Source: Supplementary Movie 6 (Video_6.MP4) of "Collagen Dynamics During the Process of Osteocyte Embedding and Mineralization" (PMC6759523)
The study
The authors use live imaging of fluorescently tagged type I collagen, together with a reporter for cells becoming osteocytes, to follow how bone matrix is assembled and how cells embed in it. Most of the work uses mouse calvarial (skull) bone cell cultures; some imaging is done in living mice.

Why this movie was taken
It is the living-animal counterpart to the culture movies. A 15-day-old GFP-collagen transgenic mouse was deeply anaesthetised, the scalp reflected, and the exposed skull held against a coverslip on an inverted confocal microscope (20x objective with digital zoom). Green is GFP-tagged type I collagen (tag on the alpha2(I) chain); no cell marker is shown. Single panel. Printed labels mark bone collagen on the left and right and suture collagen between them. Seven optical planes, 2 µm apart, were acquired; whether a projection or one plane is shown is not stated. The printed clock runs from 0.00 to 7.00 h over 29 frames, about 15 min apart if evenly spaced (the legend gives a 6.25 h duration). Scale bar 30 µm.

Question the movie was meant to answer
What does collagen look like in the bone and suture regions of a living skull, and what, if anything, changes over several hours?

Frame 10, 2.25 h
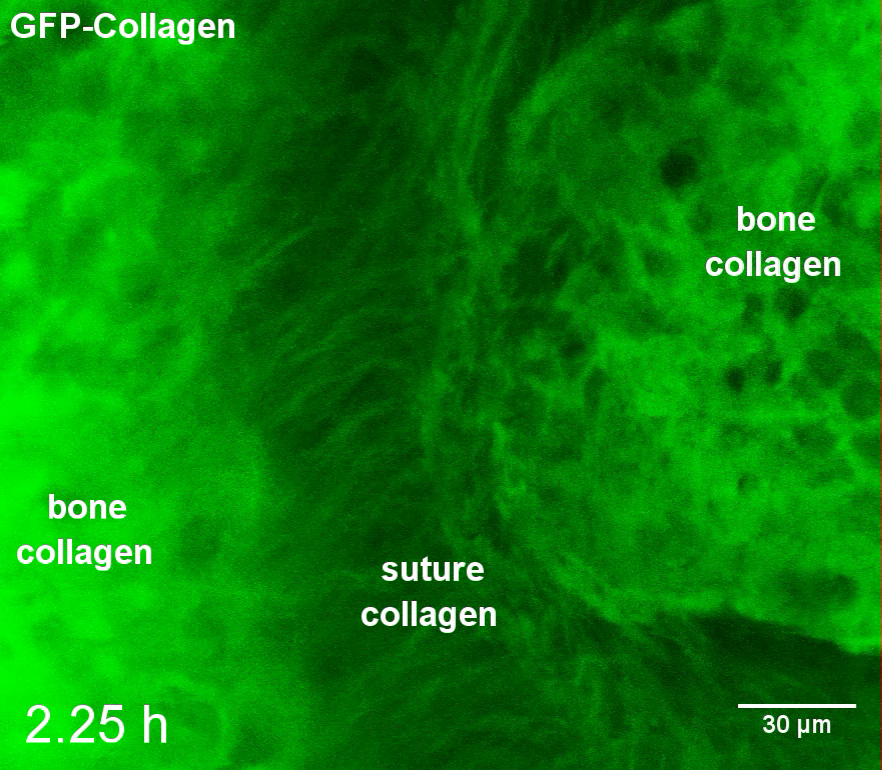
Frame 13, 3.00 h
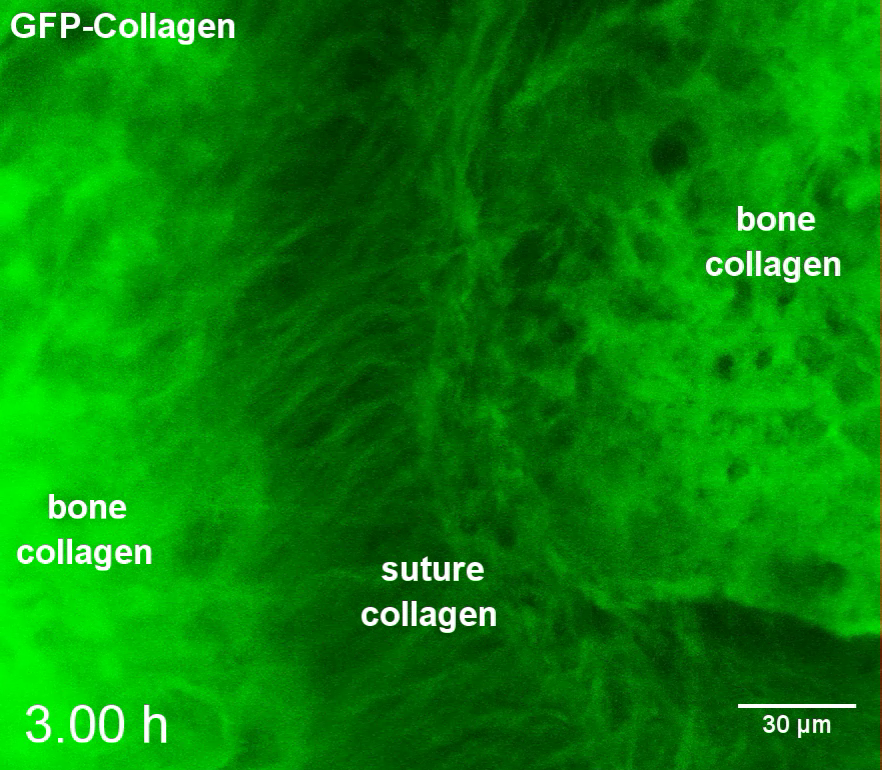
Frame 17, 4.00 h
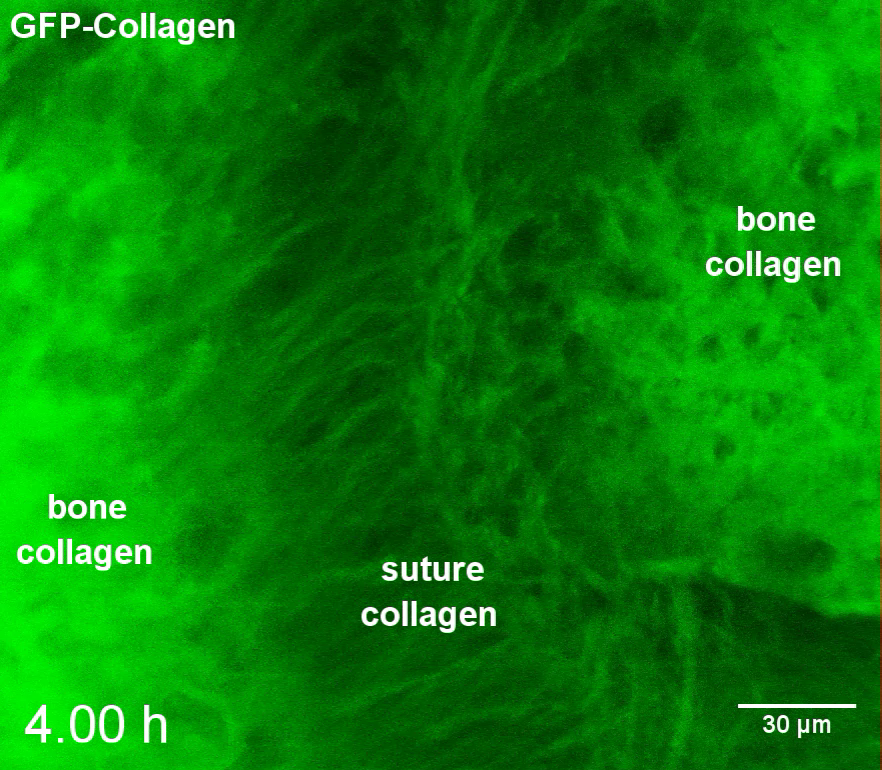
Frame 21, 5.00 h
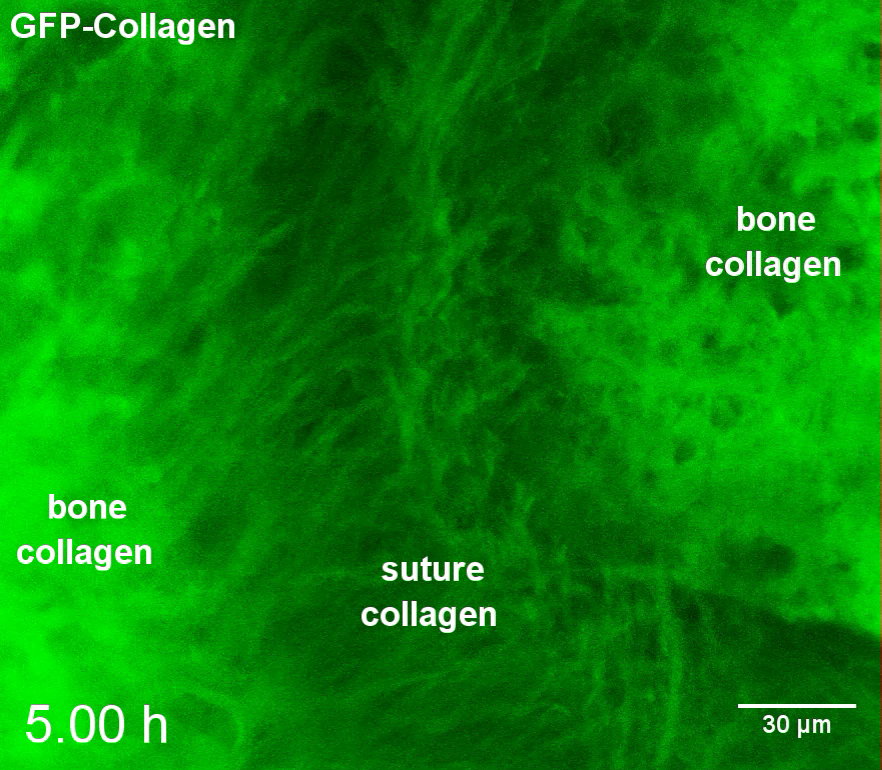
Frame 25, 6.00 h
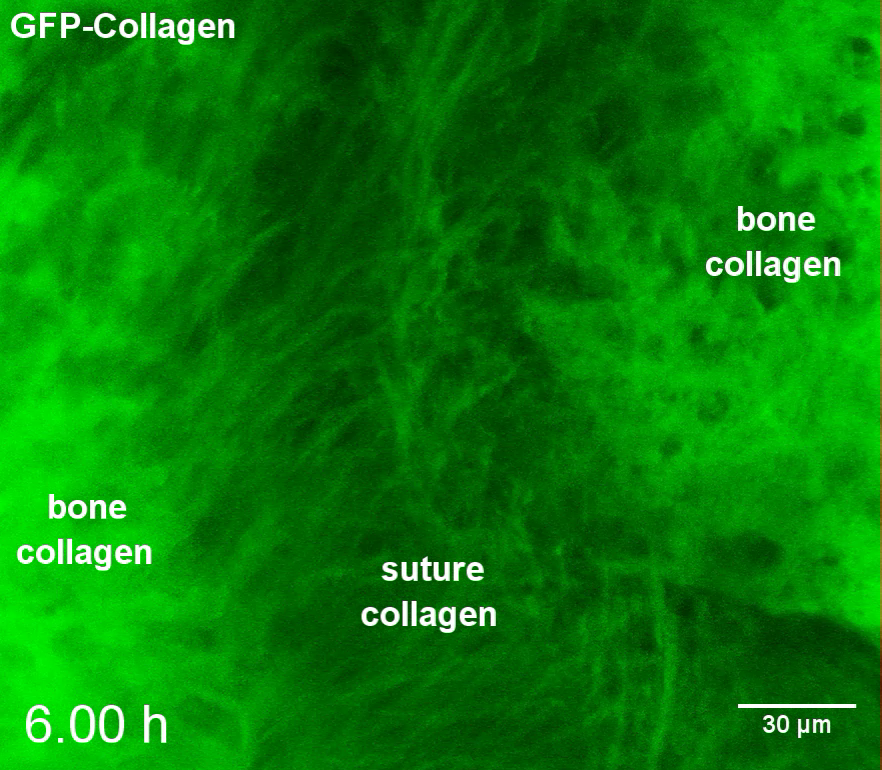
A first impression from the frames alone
Two skull plates close on the suture in a burst, with suture collagen displaced by graded amounts between them. Seen: cavities in the right-hand bone keep their spacing while travelling toward the opposite bone. The motion is slow from about 2.5 h, fastest at 4-5 h (about 10 µm) and nearly stops by 7 h, and the opposite bone comes a few µm to meet it. Suture bundles move by intermediate amounts. Known: appositional growth cannot bring buried cavities together. Inference: the suture collagen is compressed. The late acceleration and sudden slowing do not look like simple creep since mounting. Either a transient pull by contractile suture cells, as the authors' contraction reading implies, or a slip or flexing of the mounted skull could produce it.

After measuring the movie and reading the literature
Skull plates shift together across a suture
In the one living young mouse filmed, the two skull bones beside a suture moved about 26 micrometres closer, half of it within one hour, but they also slid about 13 micrometres along the suture and back, so this single movie cannot show that suture cells pulled them together and a passive shift of the mounted skull is at least as good a reading.

The cause could not be tested. There is one living animal, one field and one burst, with no dead, clamped or inhibitor-treated skull and no depth stack. What follows separates the movement, which is seen, from its mechanism, which is inferred.

The movement is real. Cavities buried in the right skull plate travel together toward the left plate. Between frames 10 and 29 the bones approach by 25.9 µm, 12.4 µm of it in the hour between frames 17 and 21, after which closing fades nearly to zero. All 12 rows measured agree, 24-27 µm, and a synthetic pull was recovered correctly. Since embedded cavities move, growth at the bone edge is not the main cause. Aligning whole frames cannot alter the distance between bones, although it makes the split between the two bones arbitrary; that the left bone 'comes to meet' the right is therefore not shown.

The first reader missed a second component. In the first 1.25 h the right bone slides 11-13 µm along the suture relative to the left, at 8 of 8 sites, and by frame 17 all 8 have slid back. Sliding then reverses within one 15-minute interval as fast closing begins. The left bone changes brightness and sharpness over the same frames.

Suture bundles do move by graded amounts. Overall, the core shortens about 8% and the two bone borders about 30%, in 13 of 13 rows; in the burst itself the contrast is weaker, 7% against 11-12%, in 10 of 13 rows. Strains of a few per cent are within error, and border patches may mix depths. Shortening in the image plane is seen; compression is inferred.

I favour passive movement of loosely joined plates in a head-down mount on a gel-coated coverslip, with a slip near 4 h and relaxation (about 60%). Several results count against it or are neutral: the holder immobilised the mouse, the decay is smooth, the suture core shortens in the burst, an equal optical step at frame 6 brought no fast closing, part of the dimming may be bleaching, and the lower right bone keeps its pattern through the burst. Brain volume or other physiological change is possible (20%). Active contraction remains possible (13%) but does not predict the reversible sliding. A purely optical effect is unlikely (7%).

The paper, PMC6759523, already reports this relative motion and attributes it to suture contraction, without rates in the passages read. New here are only the numbers and the sliding. The practical value is a caution: this movie cannot distinguish contraction from movement of the mounted skull.

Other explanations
1. Active contraction by suture cells/collagen (authors' reading), about 0.13. For: net closing, graded suture displacement, core shortening about 7% in the burst, smooth decay. Against: does not predict the reversible sliding (8 of 8 sites) or the one-interval reversal; over the whole approach the core shortens less than both borders in 13 of 13 rows. The peak is about 3.5 times the fastest culture nodule hour, a weak comparison.
2. Passive closure from brain volume/pressure change, drying, cooling or anaesthetic top-up, about 0.2. For: long anaesthesia, closing then plateau. Against: no physiological record; sliding loop needs something more. Two literature searches gave no usable test.
3. Focus, projection or registration alone, with no real approach, about 0.07. For: focus changes; stacks were aligned by translation, and intravital processing is given 'as described above'. Against: translation of whole frames cannot change bone-to-bone distance; 12 of 12 rows agree. Plate tilt could contribute to apparent approach. Registration does make the split 20 µm right / 5 µm left arbitrary, so 'the opposite bone comes to meet it' is not shown.
4. Bone growth: excluded as main cause, since embedded cavities move.

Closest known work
PMC6759523 (opened; source and nearest): same movie, relative bone motion already reported and attributed to suture contraction. Left as new: numbers only, namely the kinetics, the uneven shortening and the sliding along the suture and back.
PMC5882859 (passages opened): two-photon intravital imaging of the mouse coronal suture, suture volume at days 0 and 28; same joint, no hour-scale plate motion in passages read.
PMC5343427 (abstract only): cemented calvarial window for repeated imaging; not about suture motion.
PMC4745438 (abstract only): finite-element model treating sutures as deformable joints; modelled, not observed.
PMC3543396 (abstract only): movement artefacts in intravital microscopy of brain, spinal cord, nerve and gut; other tissues and causes.
No hour-scale burst of plate closure found in ten searches of titles and abstracts.

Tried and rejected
- First dense tracking run gave no output, replaced by; a formatting error stopped a check, rerun as a check.
- Frame 4 is a focus excursion; small patches mis-track over frames 3-5, so frames 3 and 5 were matched directly.
- Whole-right-bone fit gave 14.5% shortening, an effect of including border patches; the interior fit gives 2%. In a check the right-interior check (10 µm apart) still gives 4.5-6%, so strains of a few per cent are within error and the 8% core figure is uncertain.
- 'Core hardly shortens in the burst' failed: 7% against 11-12% at borders, with 3 of 13 rows not following the order. Uneven strain is now only weak evidence against contraction.
- 'Right bone changes plane during the burst' is not general: lower field 0.86-0.89, upper cavity 0.79-0.82, suture 0.62-0.64.

